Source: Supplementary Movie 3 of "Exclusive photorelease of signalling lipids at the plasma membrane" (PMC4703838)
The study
The authors attach arachidonic acid, a signalling fatty acid, to light-cleavable coumarin cages that place it in different cell membranes. A light pulse frees the fatty acid, and they test whether the site of release matters for signalling in a pancreatic β-cell line and in mouse brain slices.

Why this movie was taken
It shows the β-cell experiment with compound 6, arachidonic acid with a neutral, membrane-permeant cage, used for release at internal membranes. A companion movie uses a cage held at the plasma membrane. The cells are MIN6 (mouse insulinoma) in 20 mM glucose, a stimulatory amount, transfected with the calcium sensor R-GECO (brighter when calcium rises). The single greyscale panel is presumably the R-GECO channel; the frames do not name it. Confocal, 37 °C. The printed clock, read as min:s, runs from 00:00 to 59:48, about 12 s per distinct frame; each image seems to be repeated in the file. A label gives uncaging at 15:00. The text and box are overlays. No scale bar.

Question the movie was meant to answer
Does calcium activity in individual cells differ before and after arachidonic acid is released at internal membranes, and if so how and for how long?

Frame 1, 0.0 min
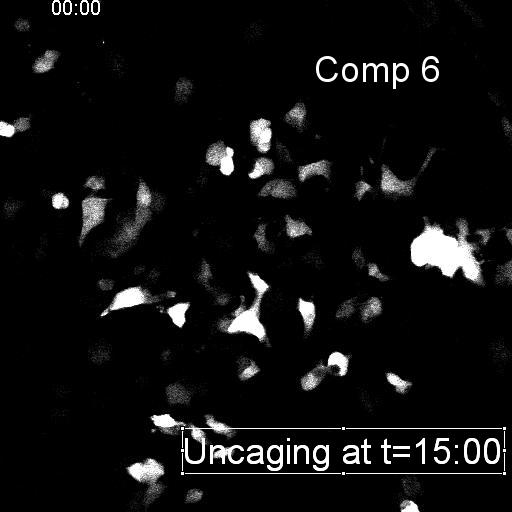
These MIN6 β-cells sit in stimulatory glucose, so their calcium machinery should already be engaged. In β-cells generally, glucose metabolism raises ATP and closes K-ATP channels, and the resulting depolarisation opens voltage-gated calcium channels. Calcium then enters in repeated bursts that drive insulin granule release, while the ER takes up and returns some of it. Arachidonic acid can tune this cycle: other work links it to the fatty-acid receptor GPR40, to potassium and calcium channels, and to ER calcium release. Compound 6 should hold it inactive in internal membranes until the light pulse at 15:00, so this first stretch gives each cell its own baseline.

At time zero the transfected cells differ widely in R-GECO signal. Some single cells and one large cluster saturate the detector, many are intermediate, and others are barely visible; untransfected neighbours probably fill some of the dark gaps. The reporter fills cell bodies and the slender processes of a few cells. One frame cannot separate high calcium from high sensor expression, and further rises in the saturated cells would be hidden. Whether cells are oscillating, and whether neighbours fire together, must come from each cell's changes over the following frames.

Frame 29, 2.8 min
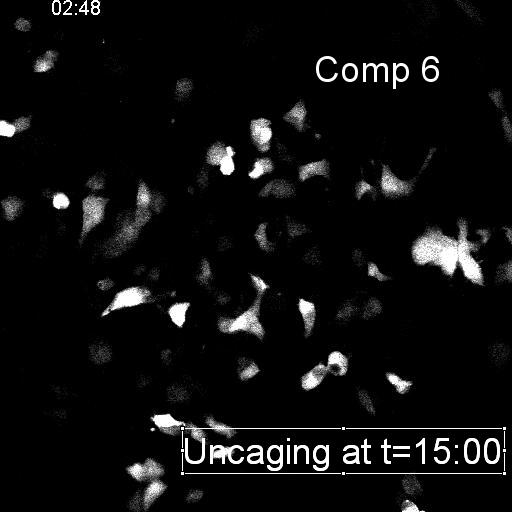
Many MIN6 cells are already firing calcium transients under glucose alone, 12 minutes before any arachidonic acid is freed. A pair of adjacent cells right of centre dims within 30 s, flares at about 1:00, fires again from 1:54 to 2:36 and is dim by 2:48; a small cell just above them joins the second flare at 2:18. The large cluster drops below saturation, refills by about 1:54 and falls again, so part of its initial brightness was calcium as well as sensor level. Recovery argues against bleaching, and steady neighbours against a focus shift.

These rises probably reflect bursts of voltage-gated calcium entry, with pumps and ER uptake clearing calcium between them. The nearby cells flaring together may be electrically coupled through gap junctions, but firing is not field-wide. The branched central cell is mostly saturated, with gaps of only 6 to 18 s near 1:30, 2:06 and 2:48, and at that last gap a cell at the lower left and one at the left edge are brighter than at the start. Other cells barely change, being quiet, steadily elevated or saturated. The baseline is therefore active and mixed, so uncaging must be judged against each cell's own rhythm.

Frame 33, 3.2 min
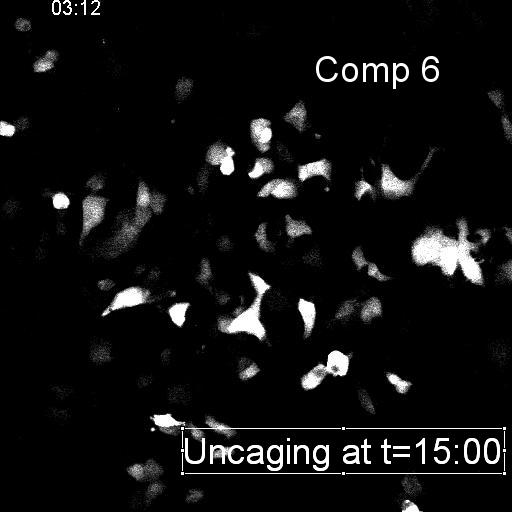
A group of central MIN6 cells enters a new burst of calcium activity while several peripheral cells finish theirs, so glucose alone is driving repeated firing. The branched central cell recovers from its dip by 2:54 and saturates by 3:00, and the rounded cell below it also fills by 2:54. The triangular cell above follows from 3:00, then its lens-shaped neighbour at 3:06 and the box-shaped cell beside that at 3:12. Also at 3:12, the pair right of centre and the small cell above it brighten again, mainly in the right-hand member. This is the pair's third flare since 1:00, so it is firing at intervals of roughly a minute.

The staggered onsets could reflect gap-junction coupling, with each cell reaching the threshold for voltage-gated calcium entry at its own time, but similar independent rhythms would look much the same. Meanwhile, the left-edge and lower-left cells that were bright at 2:48 have dimmed by 3:06, probably as pumps and ER uptake clear calcium.

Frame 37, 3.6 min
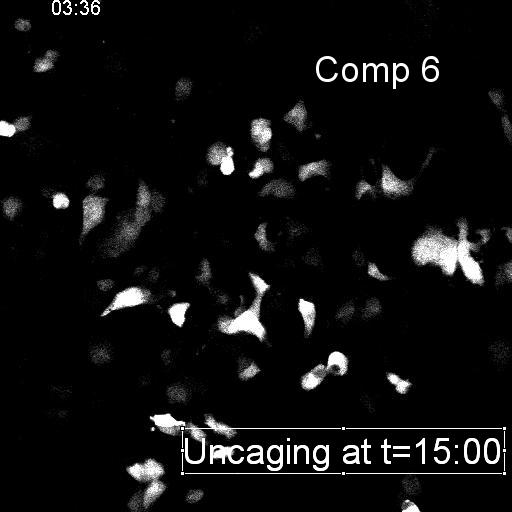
The central MIN6 cells end their burst while peripheral cells start another, so calcium activity alternates across the field under glucose alone. The lens-shaped cell, the triangular cell below it and the small cell above the pair lose most of their signal between 3:12 and 3:18. The right member of the pair instead peaks at 3:18, 54 s after its previous peak at 2:24, and is nearly back to baseline by 3:30. The box-shaped cell fades more gradually, and the branched cell remains near saturation, with a longer plateau.

Such fast falls suggest that calcium entry shuts off as a cell repolarises, leaving pumps and ER uptake to clear the cytosol, though R-GECO cannot separate these. Meanwhile, the lower-left group brightens from 3:18 and stays high through 3:36, and left-edge cells reappear at 3:24 to 3:30. Neighbours within the lower-left group rise almost together, which fits local coupling, but field-wide synchrony is absent.

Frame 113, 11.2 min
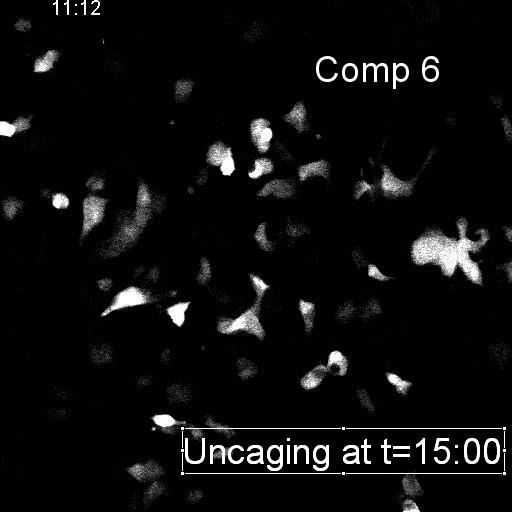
The MIN6 cells keep firing under glucose alone, with no sign of running down. The branched central cell alternates saturated plateaus of up to about a minute, as at 6:06 to 7:06 and 10:18 to 11:06, with shorter bursts and gaps, the longest from about 9:30 to 10:00. It is falling again at 11:12. Each full recovery argues against bleaching and probably marks renewed calcium entry after pumps and ER uptake have cleared the previous load.

The right member of the pair flares near 4:00, 6:06, 7:48 and 9:30, so its interval has stretched from about one minute to nearly two. At 6:06 the lens-shaped, triangular and small cells are bright with it, but the lens-shaped cell also peaks alone at 5:42 and the small cell at 4:42, so any coupling is partial. In the lower left, the lowest cells are bright at 7:24 while the elongated ones above are dim, and this reverses by 8:42, so these two sets keep separate time.

By 11:12 the spindle-shaped cell beside the branched one, the small cell below it and the elongated lower-left cells are all low. Such spontaneous drops mean that a drop after 15:00 need not be due to arachidonic acid.

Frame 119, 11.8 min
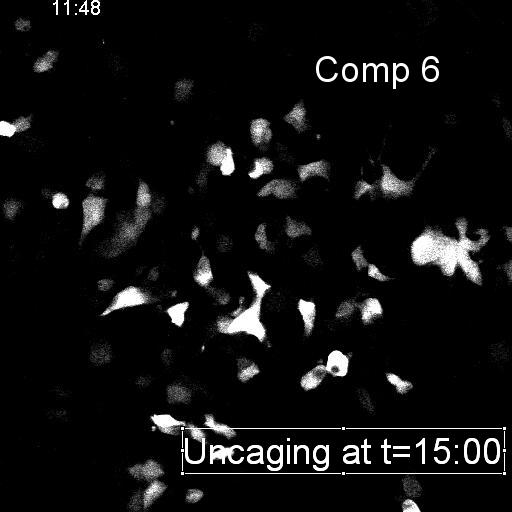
Glucose alone drives a new burst through the central and lower MIN6 cells, over three minutes before uncaging. The elongated lower-left cells and the small cell below the branched one brighten by 11:24, followed by the spindle-shaped cell and the round cell near it at 11:30. The branched cell is still low at 11:30 but saturates by 11:36 and stays there, so its low state lasted only about half a minute, an ordinary gap between plateaus.

By 11:48 the right member of the pair and the small cell above it light up together again, with a cell on the branched cell's left. This repeated joint firing strengthens the case for local coupling, though the stagger elsewhere still fits independent rhythms. The abrupt rise of the branched cell probably marks depolarisation opening voltage-gated calcium channels; ER release could add to it. Many outer cells hold steady, so a cluster of rises after 15:00 would not by itself implicate arachidonic acid.

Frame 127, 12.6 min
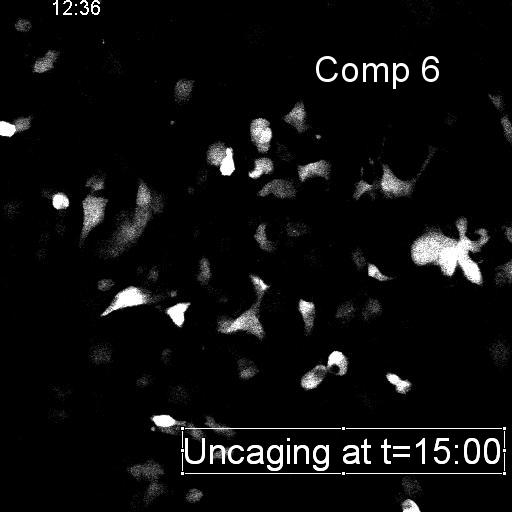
The central MIN6 cells end the burst that began near 11:30, and several stop almost together, still over two minutes before uncaging. The branched cell stays bright until 12:18, then drops sharply by 12:30 and further by 12:36. This gives a plateau of roughly 45 to 60 s. The right member of the pair and the triangular cell lose most of their signal in the same 12 s. Such a shared offset suggests that coupled cells repolarise together, closing voltage-gated calcium channels and leaving pumps and ER uptake to clear the cytosol; a chance coincidence remains possible.

Coupling is at best partial. The small cell above the pair had already faded by 11:54, so my earlier case from their joint firing holds for onset, not duration. The elongated lower-left cells dim by 12:06 and those below them by 12:18, while their saturated neighbour persists. Cells at the upper right edge meanwhile brighten from about 12:06, and steady cells elsewhere argue against bleaching or focus loss.

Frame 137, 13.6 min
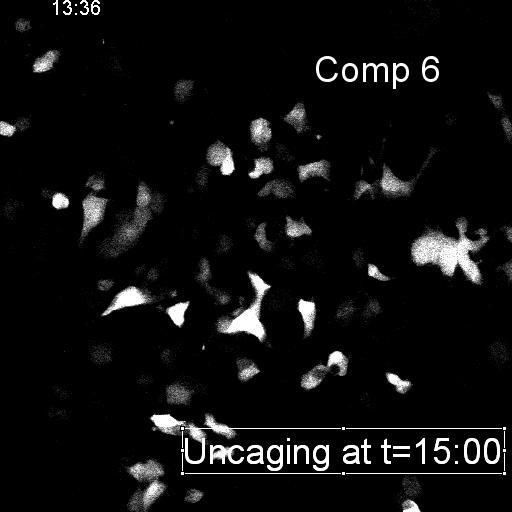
The central MIN6 cells start their next glucose-driven burst about 90 s before uncaging. The spindle-shaped cell sinks to its lowest at about 13:06 and is bright by 13:18; the branched cell stays low through 13:18, then saturates from 13:24 and holds. The same order was seen at 11:30 and 11:36, 108 s earlier, but that is only one interval and earlier gaps were shorter, so it does not define a rhythm. A repeated lead suggests the spindle cell reaches threshold for voltage-gated calcium entry first and perhaps recruits its neighbour, though two cases cannot exclude independent timing.

The lens-shaped cell instead fires briefly twice, near 12:42 and 13:18, and is low by 13:36, while the triangular cell below it climbs from 13:18 onward. The pair right of centre stays quiet, weakening its link with the triangular cell. In the lower-left group, the elongated cells rise by 12:48 and the lowest ones by 13:06, suggesting sequential recruitment or independent timing.

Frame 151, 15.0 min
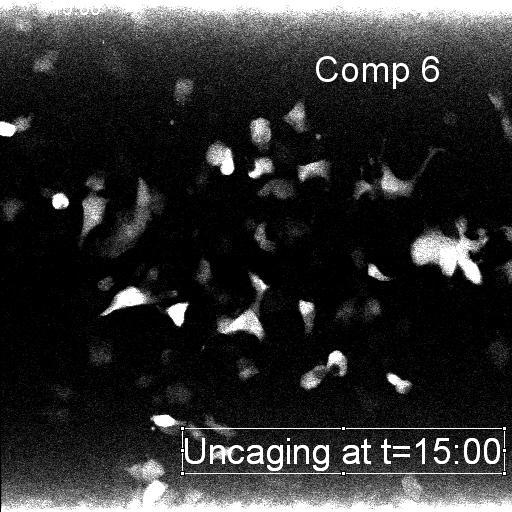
Glucose-driven firing continues right up to the light pulse at 15:00, which should now free arachidonic acid at internal membranes. The right member of the pair is active from 14:06 to 14:48, with peaks near 14:18 and 14:36. The small cell above it fires briefly at 14:06 and again at 14:36 to 14:42, so their link still looks limited to short episodes. The triangular cell falls from about 14:18 as the pair peaks, further weakening their proposed coupling. The box-shaped and lens-shaped cells both peak near 14:30 and are fading before the pulse.

The branched cell dips around 13:48 to 14:06, refills by 14:18, dips again at 14:42 and is saturated at 14:48. Its bursts are irregular, with gaps of seconds to most of a minute.

At 15:00 the branched and spindle-shaped cells and the elongated lower-left cells are dimmer. This could mark repolarisation ending calcium entry, or a very early lipid effect; spontaneous drops looked similar. The haze, probably uncaging light reaching the detector, makes apparent rises near the upper and lower edges unreliable, so the response must be judged from later frames.

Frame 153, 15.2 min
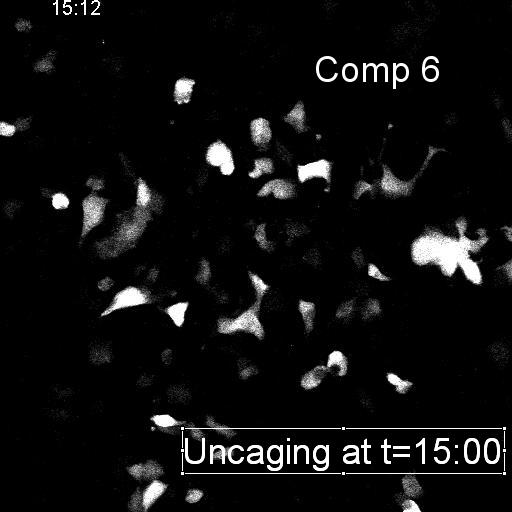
A subset of MIN6 cells raises calcium within 6 s of the light pulse, while others keep falling. By 15:06 the isolated cell near the upper edge, the rounded cell above centre and the box-shaped cell all jump close to saturation; the last two hold at 15:12, while the isolated cell is just starting to fade. The lens-shaped cell and the upper end of the elongated cell to the left rise more modestly, and the large cluster fills further. By 15:12 a dot also lights at the far tip of a thin process above the process-bearing cell, whose body has not yet risen.

The isolated, rounded and box-shaped cells go well beyond anything they did at baseline, and their near-simultaneous onset fits a shared trigger better than gap-junction spread or chance. Freed arachidonic acid may promote ER calcium release or boost voltage-gated entry. In purified protein, blue or violet light brightens R-GECO1 directly, but this fades with a half-life under a second (PMC3586699), so it cannot explain rises still present at 15:12.

The branched cell stays low and the small cell above the lens-shaped one dims, so there is no uniform response. Whether the rises outlast ordinary bursts is still open.

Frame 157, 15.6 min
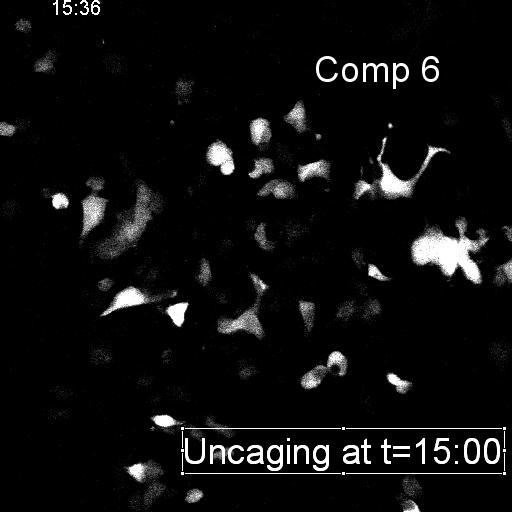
The MIN6 cells that rose together after the pulse now separate, as each clears calcium at its own pace. The isolated cell near the upper edge loses most of its signal by 15:24 and is faint by 15:36, so its rise was brief, and the upper end of the elongated left-hand cell also falls. The box-shaped cell declines gradually, much as it did after a baseline burst. The rounded cell above centre stays high with slight fading. The first rise looks like one burst per responder, which pumps and ER uptake probably ended.

The process-bearing cell responds later, and its processes lead. After the tip dot at 15:12, the thin shaft fills at 15:18, its base at 15:24 and the cell body saturates by about 15:30. Calcium, or the trigger for its release, probably swept from the thin processes into the body over about 18 s. In the lower-left group, one cell flares by 15:30 after the cell below it has dimmed; such alternation also occurred under glucose alone.

Meanwhile the main bursting cells start no new burst: the branched and spindle-shaped cells drift steadily down. This could be an ordinary gap or the start of inhibition.

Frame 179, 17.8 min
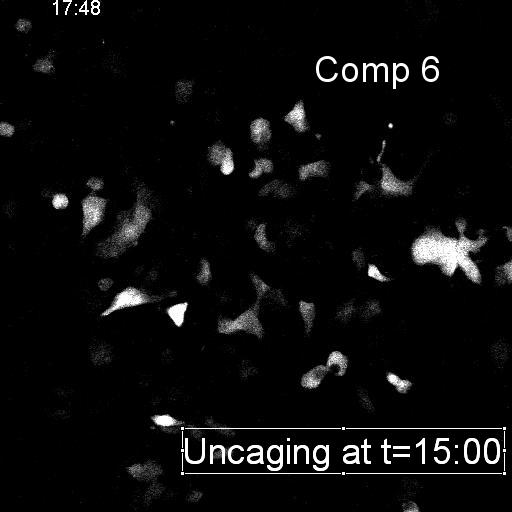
Firing stops in most of the MIN6 cells: after the brief rises that followed uncaging, they settle to low, steady calcium instead of starting new bursts. The rounded cell above centre and the lens-shaped cell fall by 16:00, and from then on the branched and spindle-shaped cells, the pair right of centre, the triangular cell and the elongated lower-left cells show no burst at all. The branched cell settles below its deepest baseline trough. The process-bearing cell declines slowly through 17:48.

A few cells escape. One of the lowest lower-left cells keeps spiking, near 16:00, 16:48 and 17:36, a left-edge cell fires twice before 17:00, and a narrow cell below the pair starts a burst at 17:06. A triangular cell near the top rises slowly, peaking near 17:00.

Bright, steady neighbours argue against focus loss or general bleaching, and no baseline pause was so widely shared. Freed arachidonic acid may be holding cells hyperpolarised or blocking calcium entry; its channel targets are unsettled, since one synthetic fatty-acid-receptor agonist opens K-ATP channels in mouse β-cells, yet arachidonic acid itself reduces voltage-gated potassium current (PMC5848828). Light damage or the coumarin by-product seem less likely, because in other MIN6 work neither ultraviolet light alone nor a coumarin-caged phosphate disturbed oscillations (PMC6419925).

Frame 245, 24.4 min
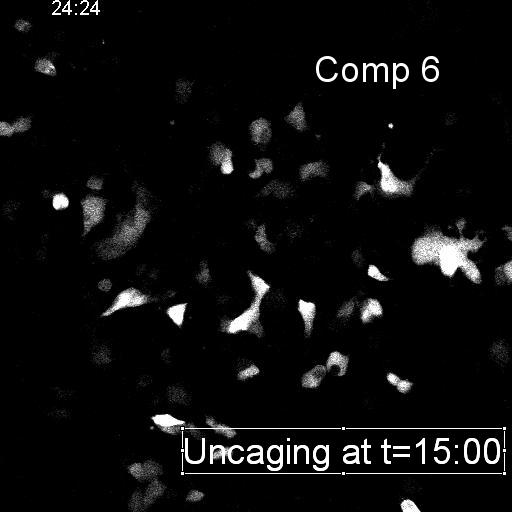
The silence after uncaging proves temporary: MIN6 cells regain calcium activity at different times, while the group above centre stays quiet. The first returns cluster near 19:30, when a left-edge cell, the right member of the pair and the round cell below fire, with a lower-left cell cycling from 19:54. The pair then rests until 22:42. The small cell below the branched one spikes from 21:18, and the tapered cell (the spindle-shaped cell beside the branched one) fires briefly at 23:00 and lastingly from 24:06.

The branched structure now shows that it is two cells. Its left body and stalk resume at 19:30 with quick spikes about every half minute, after a pause of four to five minutes, while its right lobe stays dark through 24:24. At baseline the two parts rose and fell together, so they were probably coupled then and have recovered separately.

The process-bearing cell climbs slowly from about 20:00 to a plateau, and the lower lobes of the large cluster brighten from about 19:50, one saturating near 21:00, as its left part dims.

Recovery argues against lasting light damage. Freed arachidonic acid was probably re-esterified or metabolised, letting glucose-driven depolarisation reopen calcium channels. Staggered return fits differing lipid clearance or excitability.

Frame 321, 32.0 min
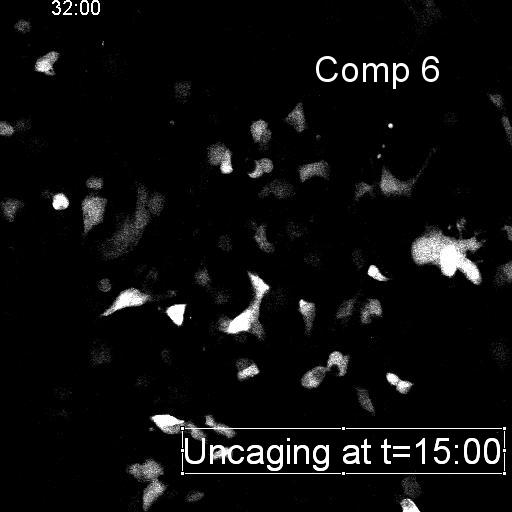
The central and lower MIN6 cells are cycling again, so glucose-driven oscillation has returned to much of the field by 32:00. The right lobe of the branched structure finally fires at 27:48, almost 13 minutes after release, and holds to about 29:48 with two dips. Near 29:00 it is saturated while the stalk is dim, the reverse of 24:24, confirming two cells. The tapered cell is low at 28:12 and high at 30:42, opposite to the right lobe. The right member of the pair stays active to 26:24, then flares near 27:20, 29:00 and 30:40, close to its late baseline interval. Cells at the right and upper edges and the upper-left pair also resume between 24:06 and 27:30, and the isolated upper cell gives one flare of about a minute from 30:12.

These reversals probably mean that voltage-gated calcium entry and clearance are alternating again, as arachidonic acid is removed or cells adapt.

Recovery is incomplete: the larger rounded, lens-shaped and box-shaped cells above centre stay nearly level. The process-bearing cell declines to a low plateau by about 29:30, suggesting one slow calcium rise rather than renewed bursting. Its thin process now survives only as separate bright dots, as if it had beaded.

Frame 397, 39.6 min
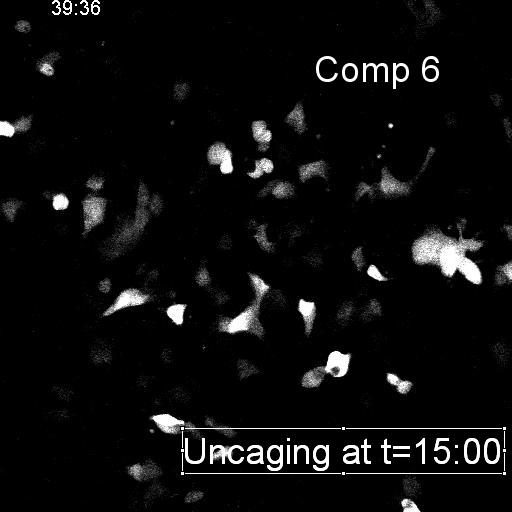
The central MIN6 cells keep oscillating, and recovery now reaches cells above centre that had stayed quiet, 19 to 24 minutes after arachidonic acid release. The bright cell beside the rounded cell refills at about 34:00, the rounded cell itself climbs back to its pre-pulse level between 36:00 and 37:30, and a smaller rounded neighbour peaks near 35:20. The right half of the lens-shaped outline flares alone at 34:18, so it is probably a cell of its own; later its level settles near baseline without large bursts. The box-shaped and process-bearing cells stay nearly level.

The rhythm of some recovered cells is slower than before. The right lobe of the branched structure fires one plateau of nearly two minutes, 35:12 to 37:06, then stays quiet. A left-edge cell holds plateaus of two to three minutes, 33:00 to 36:06 and again from 38:06, where it once cycled within a minute or two. The right member of the pair, by contrast, flares every 1.8 to 2.2 minutes, much as just before uncaging.

Longer plateaus and longer gaps probably mean that both the onset and the end of calcium entry are delayed, through lingering lipid or adaptation. The tapered cell is high as the right lobe is low at 38:18, so neighbours keep their own time.

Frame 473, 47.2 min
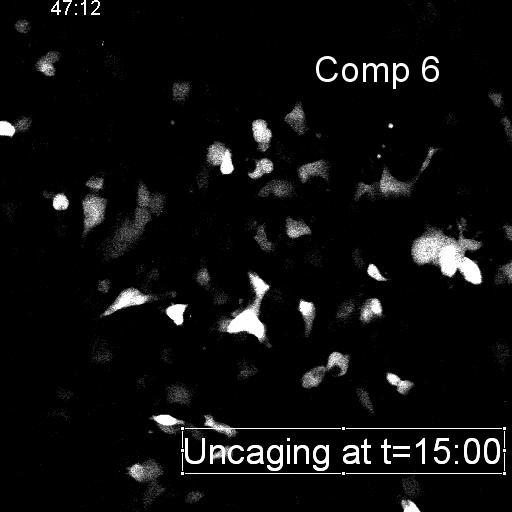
Calcium cycling in the central and lower MIN6 cells now looks sustained, 25 to 32 minutes after arachidonic acid release, but it is slow. The right lobe of the branched structure is saturated from 40:12 to 42:00, then silent for four minutes until 46:06. The round cell below fires from 39:00 to 40:54 and again from 45:00, six minutes apart, where its baseline bursts came every two to three minutes. The tapered cell fires from 42:42 to 43:48, while the branched structure is at its lowest, so the neighbours keep independent time.

The right member of the pair keeps a shorter rhythm, flaring near 40:12, 42:00, 44:06 and 46:24. The narrow cell below it bursts only at 41:24 and 47:00, so their overlaps look coincidental. The small cell above fires briefly during the 42:00 flare and at the start of the 46:24 one, so its baseline link partly survives. The lowest lower-left cells, dim at 39:36, are bright by 42:06.

Glucose-driven entry and clearance are probably alternating again, with slower switching. Above centre, the lens-shaped cell stays near its baseline level but without its former large flares, and the box-shaped and process-bearing cells stay level, below their pre-pulse values. Lingering lipid action, light damage or slow drift could explain this.

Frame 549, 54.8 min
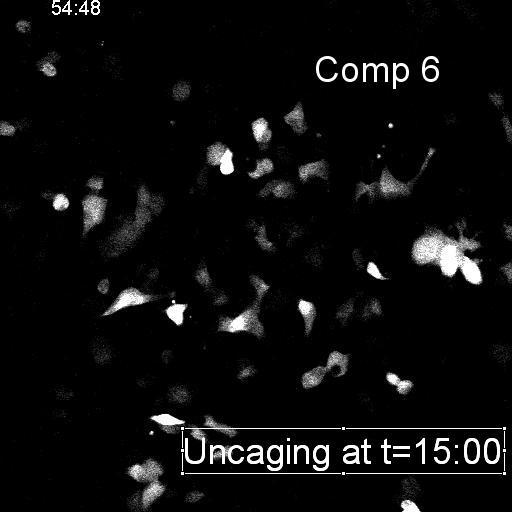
Glucose-driven calcium firing continues nearly 40 minutes after arachidonic acid release, so the central cells show no sign of returning to the post-pulse silence. The right lobe of the branched structure fires one plateau, 51:00 to 52:30, after more than three quiet minutes. At 53:30 and 54:48 the left body stays bright while the right lobe is dim, as expected for two cells on separate timing.

Near 51:00 the right lobe, the round cell below, the upper-left pair and a left-edge cell all rise within about 12 s. They lie too far apart for direct contact, so this may be chance among slow rhythms, or a signal passed through unlabelled neighbours. The right member of the pair, the narrow cell and the triangular cell overlap at 47:12 and 52:18, but the pair also fires alone near 50:00, so these overlaps do not show coupling.

The lowest lower-left cells cycle too and are bright at 54:48. The box-shaped and process-bearing cells remain level, so recovery still differs between cells. The slow plateaus that returned after the silence have not sped up, which suggests a lasting change in how these cells start and end calcium entry, though slow drift during long imaging could contribute.

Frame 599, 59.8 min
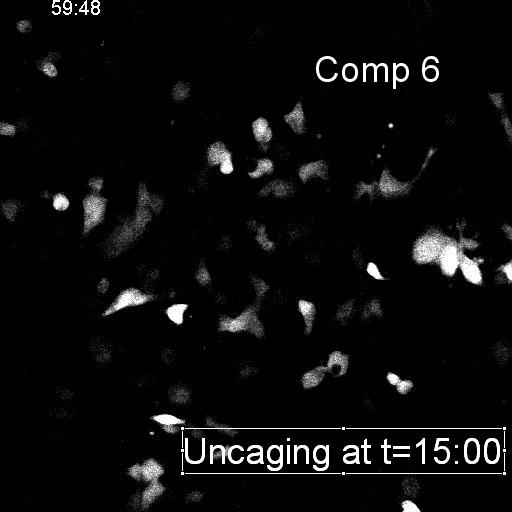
The MIN6 cells are still firing under glucose as the movie ends, almost 45 minutes after release, and each switches on its own schedule. The right lobe of the branched structure flickers at 55:12, saturates from 56:18 to 57:36, then falls quiet; the left body and stalk are bright with it and drop by about 58:00, so the two cells overlap again here. The round cell below fires from 56:42 to 58:12 while the cell joined to it stays level. The tapered cell rests from about 57:00 to 58:30. The right member of the pair flares near 57:00 and 59:00, the triangular cell at 55:24 to 56:24, and the narrow cell from 57:48, so these three do not fire as a unit.

Overall, release was followed by a brief rise in some cells, minutes of widespread silence, then staggered recovery into a slower rhythm: many cells now fire longer plateaus separated by longer gaps. A transient block of excitability or calcium entry, relieved as the lipid is metabolised, would fit, but R-GECO reports only calcium and cannot show it. The box-shaped and process-bearing cells remain level, so recovery is incomplete. Without a cage or light-only control here, arachidonic acid's role remains an inference.

